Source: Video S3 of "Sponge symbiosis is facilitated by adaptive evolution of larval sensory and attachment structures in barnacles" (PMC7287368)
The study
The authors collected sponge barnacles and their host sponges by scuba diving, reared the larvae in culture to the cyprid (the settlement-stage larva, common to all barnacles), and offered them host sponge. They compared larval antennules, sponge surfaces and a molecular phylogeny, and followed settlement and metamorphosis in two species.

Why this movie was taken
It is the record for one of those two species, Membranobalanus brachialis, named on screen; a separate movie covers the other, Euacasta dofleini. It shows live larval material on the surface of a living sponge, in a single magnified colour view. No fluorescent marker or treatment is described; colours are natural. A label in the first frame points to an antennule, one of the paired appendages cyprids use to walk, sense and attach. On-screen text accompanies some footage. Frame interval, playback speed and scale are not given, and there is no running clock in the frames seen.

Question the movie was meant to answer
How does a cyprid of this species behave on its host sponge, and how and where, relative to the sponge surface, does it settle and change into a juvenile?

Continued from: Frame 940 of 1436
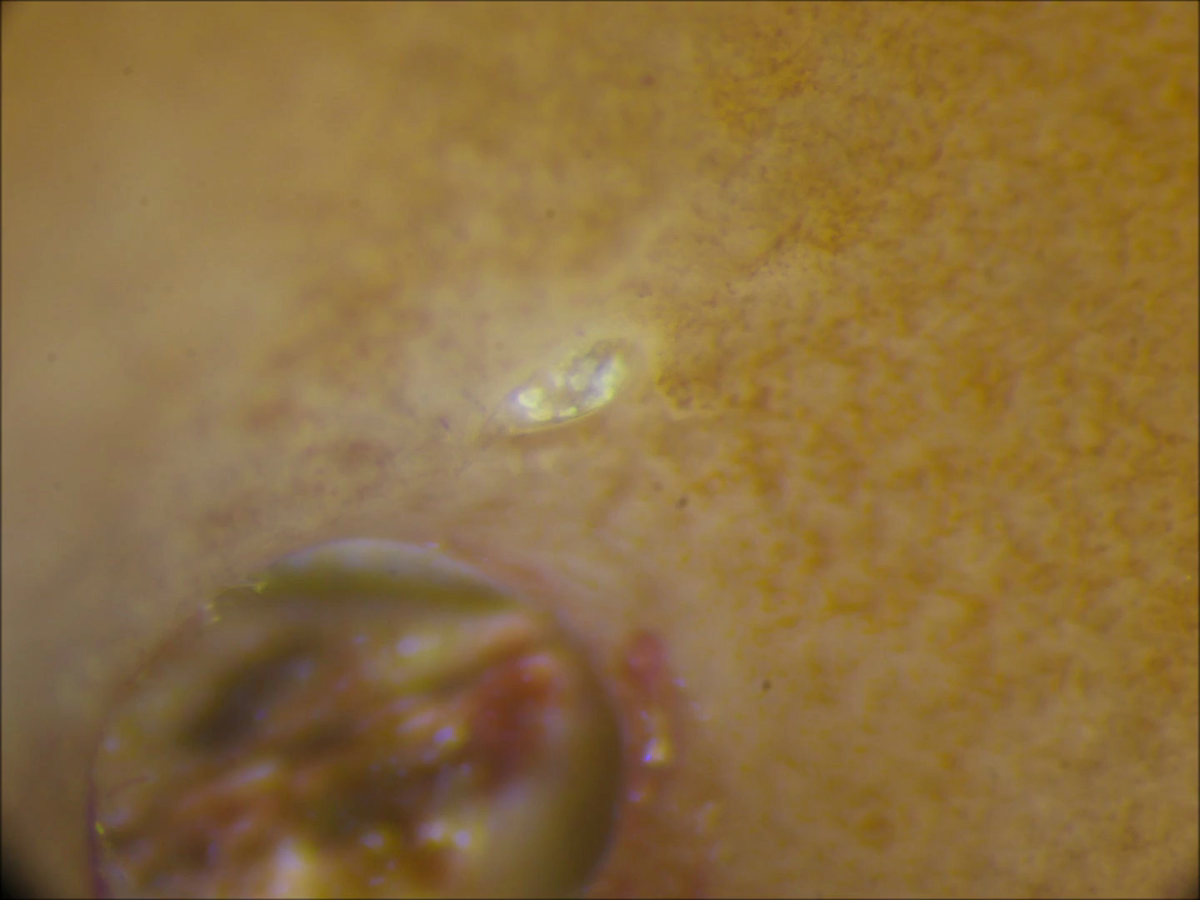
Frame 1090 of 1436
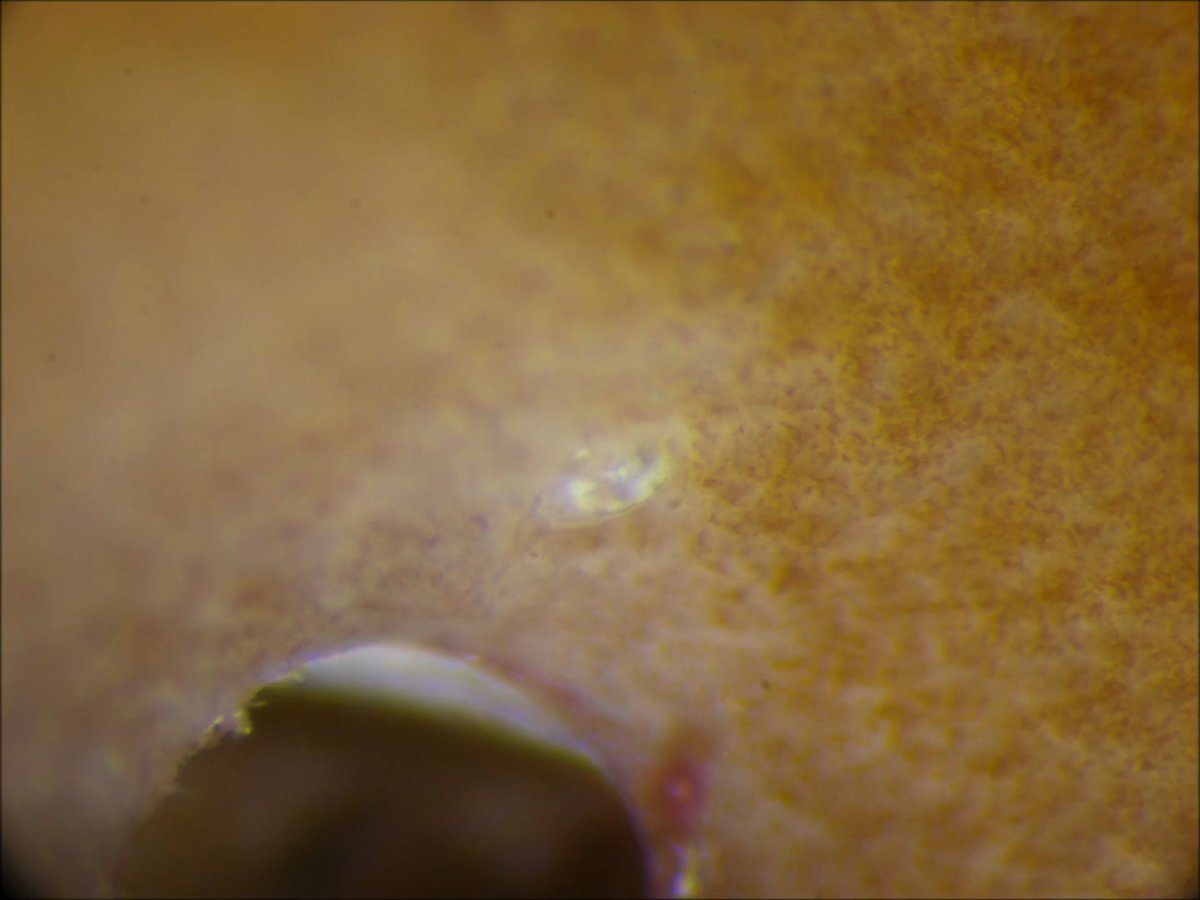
The cyprid stays anchored in the sponge skin, and any further sinking here is slight. Its exposed bright part shortens by less than a tenth across the run of still views. In the last two the lighting of the whole scene changes: the granules look softer and a broader pale oval shows around them. That change of tone says little about burial. A thin carapace edge still shows toward the occupied opening.

The larva, rim and pigmented rim spot shift together in several steps, so the host or stage is moving while the larva's hold persists. The larva ends only about five per cent farther from the rim spot, through skin stretching or tilt.

Inside the opening, the tissue folds stay visible until the view blurs and then turns dark. This happens between separate views, so no tissue was seen withdrawing; changed illumination, a surface film or movement of the animal inside could explain it. No shell plates or shed carapace are visible, so metamorphosis is still not shown.

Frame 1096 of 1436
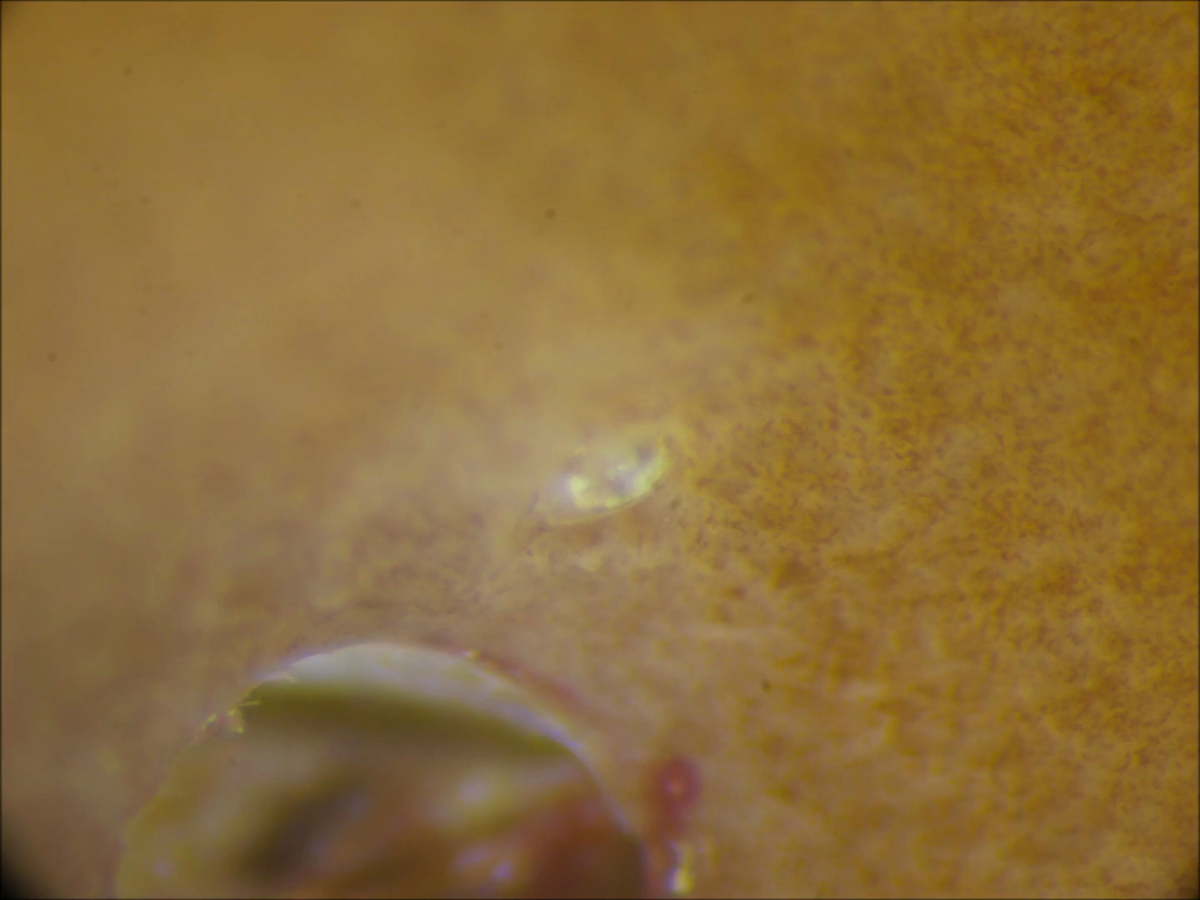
The cyprid keeps its hold in the sponge skin and sinks no further that can be seen. The exposed part of its body keeps its length and its spacing from the rim of the occupied opening and from the pigmented rim spot, and a thin carapace edge still shows toward the opening. The host rim also keeps its curve and its fringe of fine projections, so there is no sign of contraction or overgrowth.

Between two still views the opening's interior becomes visible again, with pale and reddish folds, while the larva's granules and the surrounding skin change in tone. The folded tissue had therefore probably stayed in place, with altered lighting hiding it, although an unseen interval separates the views. No shell plates or shed carapace are visible, so metamorphosis remains unshown.

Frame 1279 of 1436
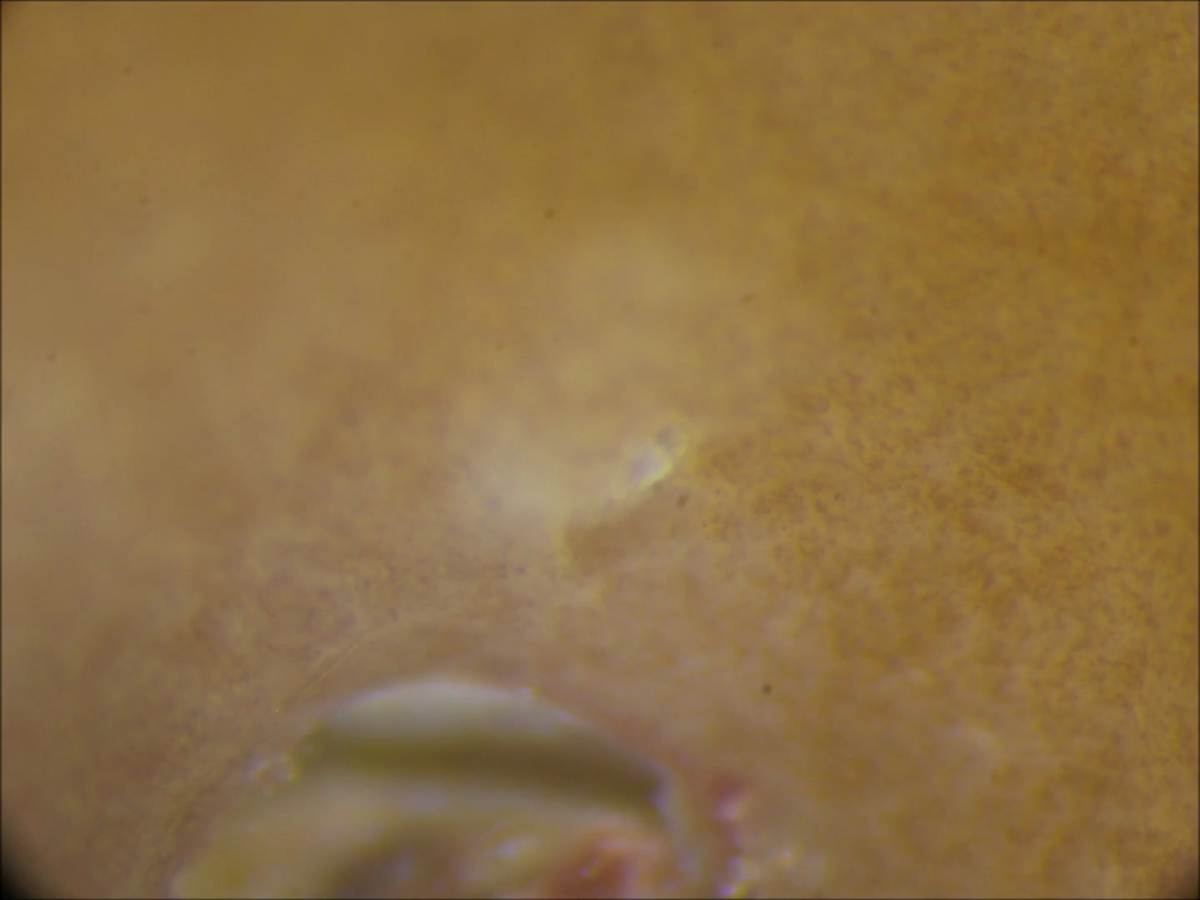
The cyprid now looks largely hidden in the sponge, although part of the change comes with altered lighting and focus. Little happens over the first views. Then, between two of them, pale skin streaks fan out from the larva and its bright granules dim; later the granules disappear from one end, leaving only a short bright part at the end beside the darker skin. A smooth, pale mound lies over or against the hidden end, and the thin carapace edge toward the opening has given way to a shadowed step ending in a small notch. The larva probably works beneath the host's thin skin, lifting it into the mound, while sponge cells may also spread over the body; the views cannot separate these.

The neighbour in the opening probably stirs at the same time. In the view where the streaks first appear, rows of elongated glints stand over the opening and beyond its rim, as expected of feeding limbs partly extended, and in the next view they are gone. A thin thread also lies across the skin beyond the opening for a few views; it may be debris.

The rim lies only about five per cent farther off, so it has not engulfed the larva. No juvenile shell plates are visible.

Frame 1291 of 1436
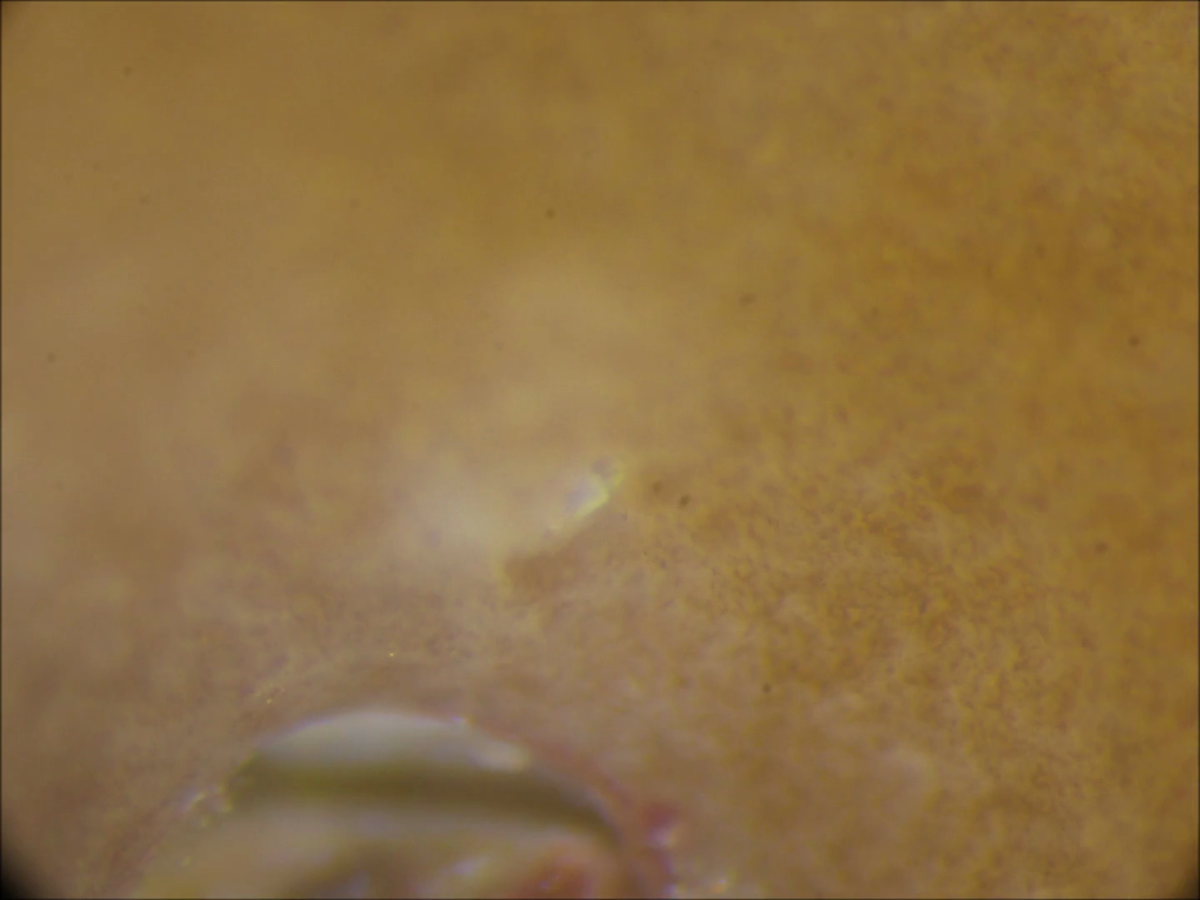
The cyprid remains lodged under its mound of sponge skin and goes no deeper that can be seen. Its short bright exposed end, the shadowed step and the notch keep their form, and the pale cover stays in place. The larva, mound, rim and pigmented spot shift together between the still views, with almost no change in their spacing. The larva is therefore being carried with the sponge or stage, its hold intact.

Inside the occupied opening, a sharp fold at one end of the lining gives way to a smooth arc with a pale patch beneath the rim. A small movement of the animal inside could do this, but so could a shifted film or reflection. The rim itself does not close toward the larva. No shell plates are visible, so metamorphosis, if begun, is hidden beneath the cover.

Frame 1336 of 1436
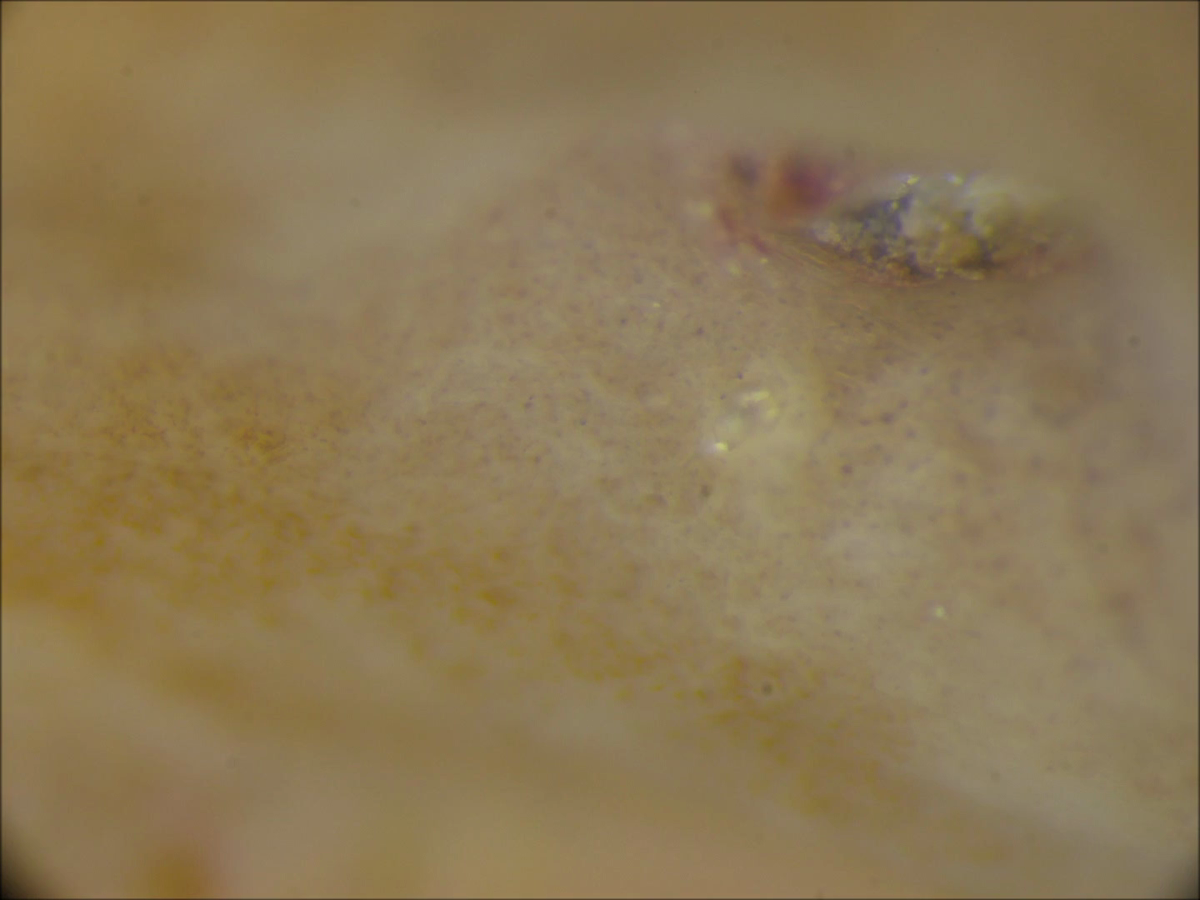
The larva is probably now enclosed in the sponge skin, with little more than its bright granules showing through. Early on, under different lighting, a whole oval body outline and several granules reappear, so much of the body is still at or just beneath a translucent surface. The opening there is filled with pale, opaque lobes.

The view then jumps and appears turned by about half a circle: the pigmented rim tissue and the darker area of skin have both swapped sides, while the larva's long axis keeps its slant, as expected if this is the same site. The granules now lie in a pale halo blending into the skin, with no distinct carapace edge, as expected if host tissue is closing over the body. The final shrinkage of the granular patch is not clear sinking, because its distance from the rim shrinks too and the opening looks flattened, as a more distant or tilted view would produce.

Fine dark dots in the surrounding skin may be inhalant pores or pigment cells. The opening now shows rough, granular material, which could be the closed cover plates of the animal inside or debris gathered at its mouth. No shell plates are visible on the larva.

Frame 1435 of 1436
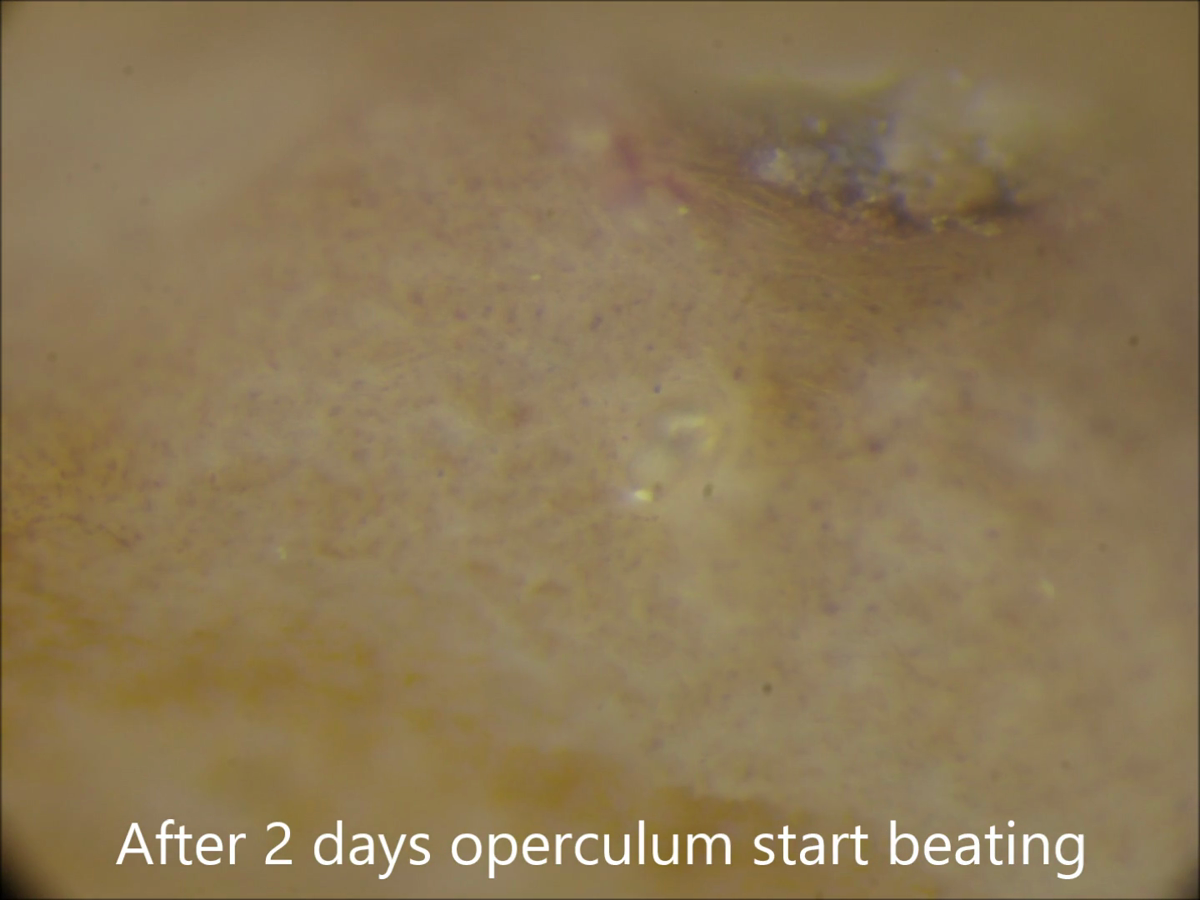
The animal has probably become an embedded juvenile that keeps an opening to the water: the authors' caption says that the operculum starts beating "after 2 days", presumably from settlement. In other barnacles, paired opercular plates open and close over the feeding limbs, allowing water exchange and later feeding, so the sponge must not seal this gap.

The pale oval stays flush with the host skin beside the occupied opening. It holds a bright crescent, a rounder pale patch and a bright point, and these keep the same arrangement from view to view, varying only in sharpness. The crescent, previously read as granules, may be the opercular edge. The views are separate stills, so even a beating operculum would not show as movement, and none is demonstrated. Distinct plates remain unresolved, and metamorphosis itself was not seen. The larger spacing to the rim follows a closer view, not migration.

At the opening, a blurred reddish body is present in some views and gone in others while the pink rim tissue stays. It probably belongs to the animal inside, which would then still be alive and moving.

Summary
A barnacle cyprid has one irreversible task: to find a site, attach and metamorphose. Here the site is living tissue, so the larva must enter its host yet keep access to water. The *Membranobalanus brachialis* cyprid explored the sponge skin (frames 61–280), travelling about two body lengths, then pivoting over one small patch with its antennules reaching ahead. By 283 it lay beside a large opening and rocked there without leaving (to 370). That opening is probably the aperture of an adult barnacle: a jointed, setose limb lay across it at 706–718. The authors caption embedding from 373, but the first hint of sinking came at 589, where one carapace margin faded into pale skin. Less of the body was exposed by 727 and 850–940, and by 1336 little more than bright granules showed through the skin. The larva moved with its host, so its hold persisted, although cement was never seen. By 1435, captioned "after 2 days", a pale oval lay flush with the skin, probably a juvenile with an operculum. Continuous footage ends at 586; the rest is still views at unknown intervals, so rates cannot be given.

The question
The movie answers it partly. Exploration on the sponge surface is clear (61–280), as is the choice of a site beside the opening (283–370). Progressive embedding into the skin is well supported by comparing 283, 589, 727, 940 and 1336, although lighting, focus and rolling of the larva account for some of the change; at 1297 the whole body outline could still be seen. The animal ends up within the host's surface layer, beside the opening rather than inside it. How it gets in is not shown: the antennules are hidden, so piercing, pushing and overgrowth by sponge cells remain possible. Metamorphosis is not seen. In the companion movie of *Euacasta dofleini*, by contrast, the shed carapace and a plated juvenile are plain to see on the sponge. Here the juvenile stage rests mainly on the caption, because distinct plates are not resolved and separate stills cannot show beating.

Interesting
1. The larva settled beside an opening that is probably occupied by an adult barnacle (limb at 706–718, rows of glints at 1153). Barnacle adults carry a settlement pheromone, SIPC, in *Amphibalanus amphitrite* (PMC4951644), so the neighbour may have attracted it; softer or injured tissue around the aperture could also matter. Confidence is moderate for the occupant and low for attraction, with one larva. Offer sponge pieces with a live adult, with an emptied aperture and with none, and map the settlers.

2. The cover seemed to come from skin immediately around the larva; the opening's rim never advanced over it (727–1336). The larva may burrow while the host heals over it. Confidence is moderate for local cover and low for mechanism. Section fixed stages, label sponge cells, and compare live cyprids with dead ones or inert beads pressed into the skin.

3. A bright structure remained at the surface after the body was covered (1336–1435). If it is the opercular edge, the juvenile may stop the sponge from sealing it in, by movement or chemistry. Confidence is low, because glints and granules look alike. Film continuously at high magnification with fixed lighting, then immobilise the operculum and see whether sponge tissue closes over it.

